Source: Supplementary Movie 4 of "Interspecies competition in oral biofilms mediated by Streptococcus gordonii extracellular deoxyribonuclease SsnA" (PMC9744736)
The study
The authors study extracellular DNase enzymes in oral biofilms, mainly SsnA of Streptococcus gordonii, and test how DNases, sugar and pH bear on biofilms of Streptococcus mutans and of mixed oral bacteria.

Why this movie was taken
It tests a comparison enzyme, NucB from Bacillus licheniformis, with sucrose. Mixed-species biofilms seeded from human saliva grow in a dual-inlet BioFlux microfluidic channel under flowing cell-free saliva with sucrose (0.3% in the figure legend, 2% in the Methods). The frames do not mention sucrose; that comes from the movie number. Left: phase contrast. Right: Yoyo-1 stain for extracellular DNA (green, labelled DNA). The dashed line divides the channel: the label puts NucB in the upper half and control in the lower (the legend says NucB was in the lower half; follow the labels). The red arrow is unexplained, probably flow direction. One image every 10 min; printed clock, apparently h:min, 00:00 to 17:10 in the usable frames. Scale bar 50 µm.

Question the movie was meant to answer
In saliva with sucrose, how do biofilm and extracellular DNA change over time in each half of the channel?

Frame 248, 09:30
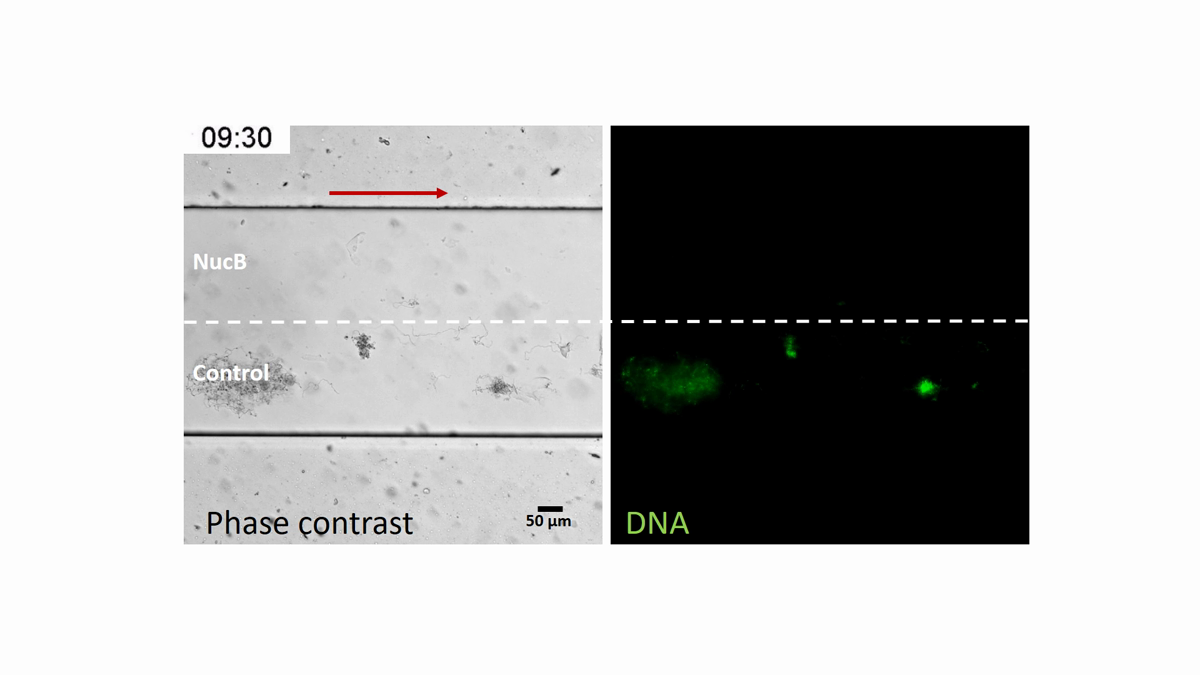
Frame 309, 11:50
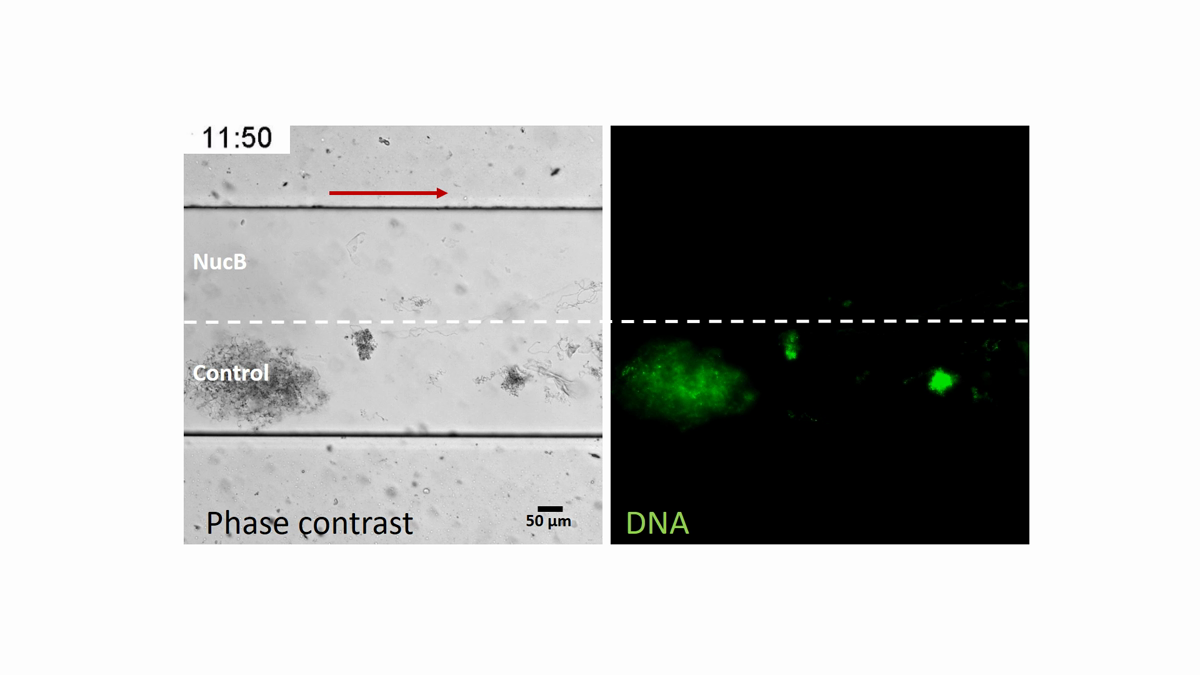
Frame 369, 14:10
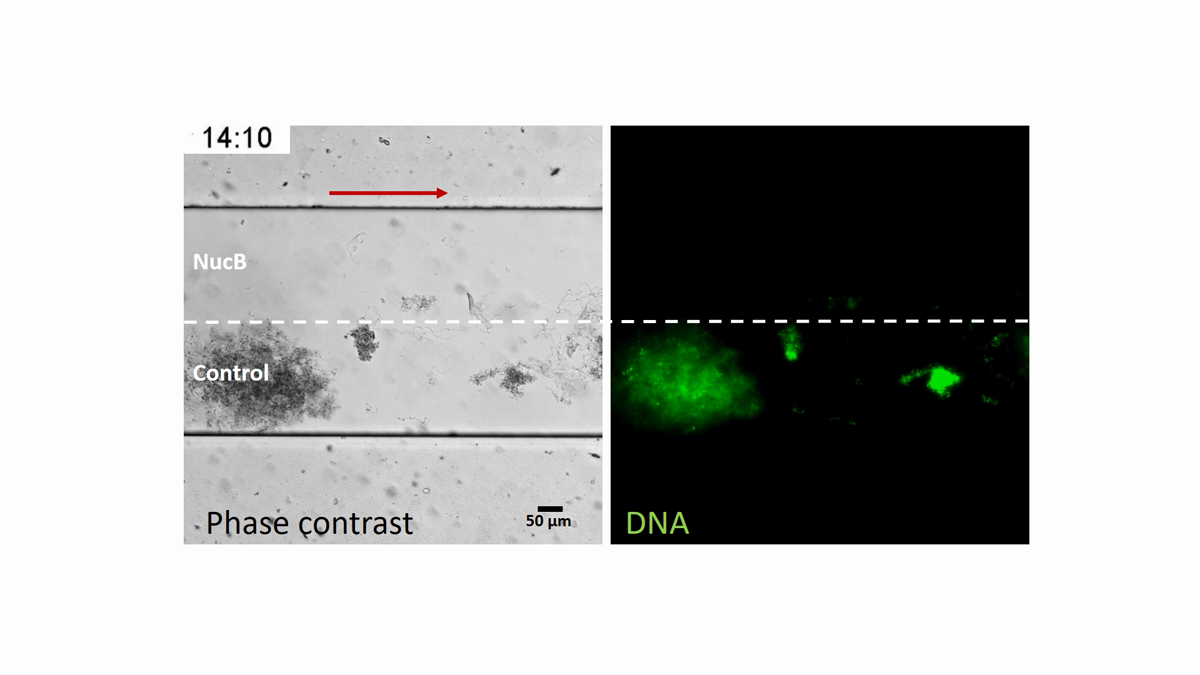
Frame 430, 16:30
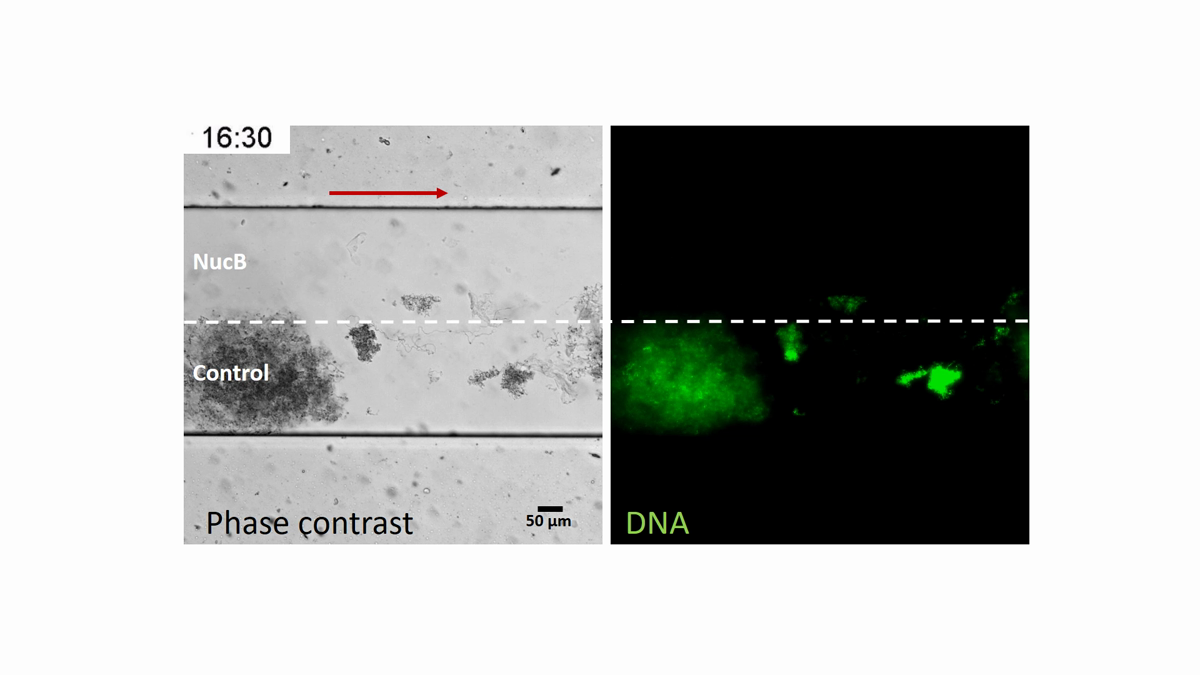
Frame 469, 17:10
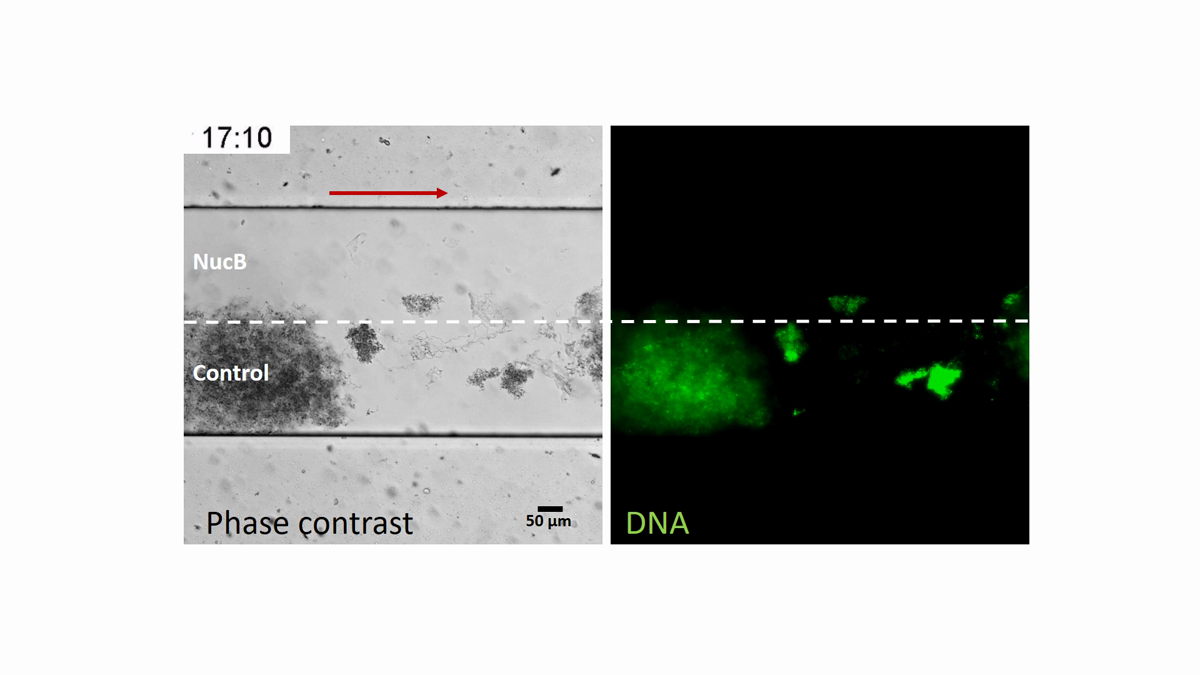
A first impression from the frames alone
A stretched tether becomes a template for a DNA-rich arm that thickens on the upstream side. Seen: after the colony slips downstream near 10:10, its upstream strands are pulled out; the strand then fills into a knobbly, Yoyo-1-positive bar whose far end barely moves. Inference: flow-induced displacement is turned into new architecture, with cells multiplying along the load-bearing strand and DNA accumulating there. Tension or interception of passing cells could favour growth on the strand, and the reinforced arm may explain why the colony stops moving afterwards. The earlier tether, at 06:00, had little DNA and broke, so reinforcement by DNA is a plausible but unproven idea.

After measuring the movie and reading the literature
A stretched bacterial strand grows into an arm
In one case, after flow dragged a small mouth-bacteria colony about 50 micrometres downstream, one thin strand left behind it filled out over eight hours into a DNA-stained bar, at the rate the colony itself had grown earlier and only after the colony had already stopped moving.

What could not be tested comes first: with one image every ten minutes, no cell tracking and no enzyme or force change on the strand, neither growth nor tension is measured directly. Everything here rests on one arm on one colony in one movie; the full sequence was seen in none of the three other movies.

Seen: a small compact colony in the control half is dragged downstream in steps between about 08:30 and 10:10, about 48 µm by the printed bar. Loose strands lay upstream of it. After the last jump one remained, straight and thin, its far end where an earlier loop had ended. Over eight hours it kinked, coiled and closed up into a knobbly bar. Its dark mass rose about tenfold, while its far end crept only about 23 µm. Drift is zero and both channels agree. The observation stands.

Inferred: ordinary multiplication in place. The bar doubled every 72 minutes (95% 68-77); the same colony, when young and of similar mass, doubled every 73 minutes (68-79). Against this, the arm was the fastest-growing structure at its own time (113 to 258 minutes for three others), it held 1.3 to 1.9 times the young colony's DNA signal at equal mass, and noisy steps leave room for small captures. Thick colonies saturate in dark mass and late DNA saturates too, so these are cautions, not refutations.

DNA does not lead. The strand was Yoyo-1-dark for nearly an hour after stretching; stain appears from about 11:00 and rises with mass, ending near the parent colony's ratio, 3.1 against 2.9. By eye, the weakly DNA-positive strand before the jump was the one lost. The thick arm cannot explain why the colony stopped: it was still at 10:10, with the strand at its thinnest, and the neck stayed thin throughout.

Filling-in is not special to a stretched strand. A cluster in the NucB-labelled half, near the dividing line, also thickened and gained DNA, though NucB may not be effective there, so this is no clean DNA-removal test. Strands in Movie 2 fill in as well. Conversely, an attached cluster just upstream stayed thin, which weakens the idea that being pinned is sufficient.

The paper plots bulk DNA per half; Fig. 8c prints the finished arm without comment. DNA-backed streamers under flow are established in other bacteria. What remains is a single, modest growth sequence.

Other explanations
1. Capture of drifting cells as main source (about 18%). For: sheets and strands lodge nearby; the upstream tip is thickest; 10-min imaging. Against: close to exponential growth (r2 0.98) at the colony's early rate; the window just upstream (x 430-462) hardly gained mass.
2. Tension promotes growth or DNA release on the strand (about 8%). For: fastest-growing structure at that time; DNA-to-mass curve above the young colony's. Against: no faster than the same colony when young and unstretched; a NucB-half cluster and Movie 2 strands also fill in. Tension was not measured.
3. DNA reinforcement halts the colony (under 3%). Against: timing and thin neck. It could still help later.
4. Drift, focus or display artefact (under 1%). Against: zero drift, both channels, gradual over 8 h.
5. Elastic refolding of the strand alone. Against: dark mass rises about tenfold while the end-to-end distance does not fall.

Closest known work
Nearest opened: PMC10710452 (passages): says DNA forms the backbone of flow-suspended streamers, in Burkholderia. Same: DNA in filaments under flow. Differs: here the strand is DNA-dark when stretched and gains stain later as it thickens.
PMC9380405 (opened passages): streamers in straight channels, and flow elongating biomass; different species, no slip-then-arm event in the passages read.
PMC9744736 (source, opened): same movie; endpoint picture only.
PMC4538384, PMC4997318, PMC11735801 (search abstracts only): floc streamers drawn by flow, their deformation and failure, and leaning microcolonies with streamers.
Left as new: one described sequence (slip, residual strand, in-place-like thickening, stain lagging) in a saliva biofilm. Eight searches of open papers; work on streamers catching passing cells is a recalled lead, unchecked.

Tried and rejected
First frame-difference script failed on an import and was rerun. Window 'oth' missed the middle colony and was replaced. Fitting the colony from 04:00 gave about 30 min because it only arrives at about 06:00; refitted from 06:30; starting at 06:00 gives 69.5 min. The 'lobe' window was rejected as a growth control (r2 0.69). My earlier use of the upstream window as a 'loose strand' control is withdrawn: a check shows a cluster that stays put. The first reader's broken tether is seen as a downstream strand with a DNA-positive blob, last connected about 09:00 and gone by 09:10; whether DNA decided its failure could not be tested.

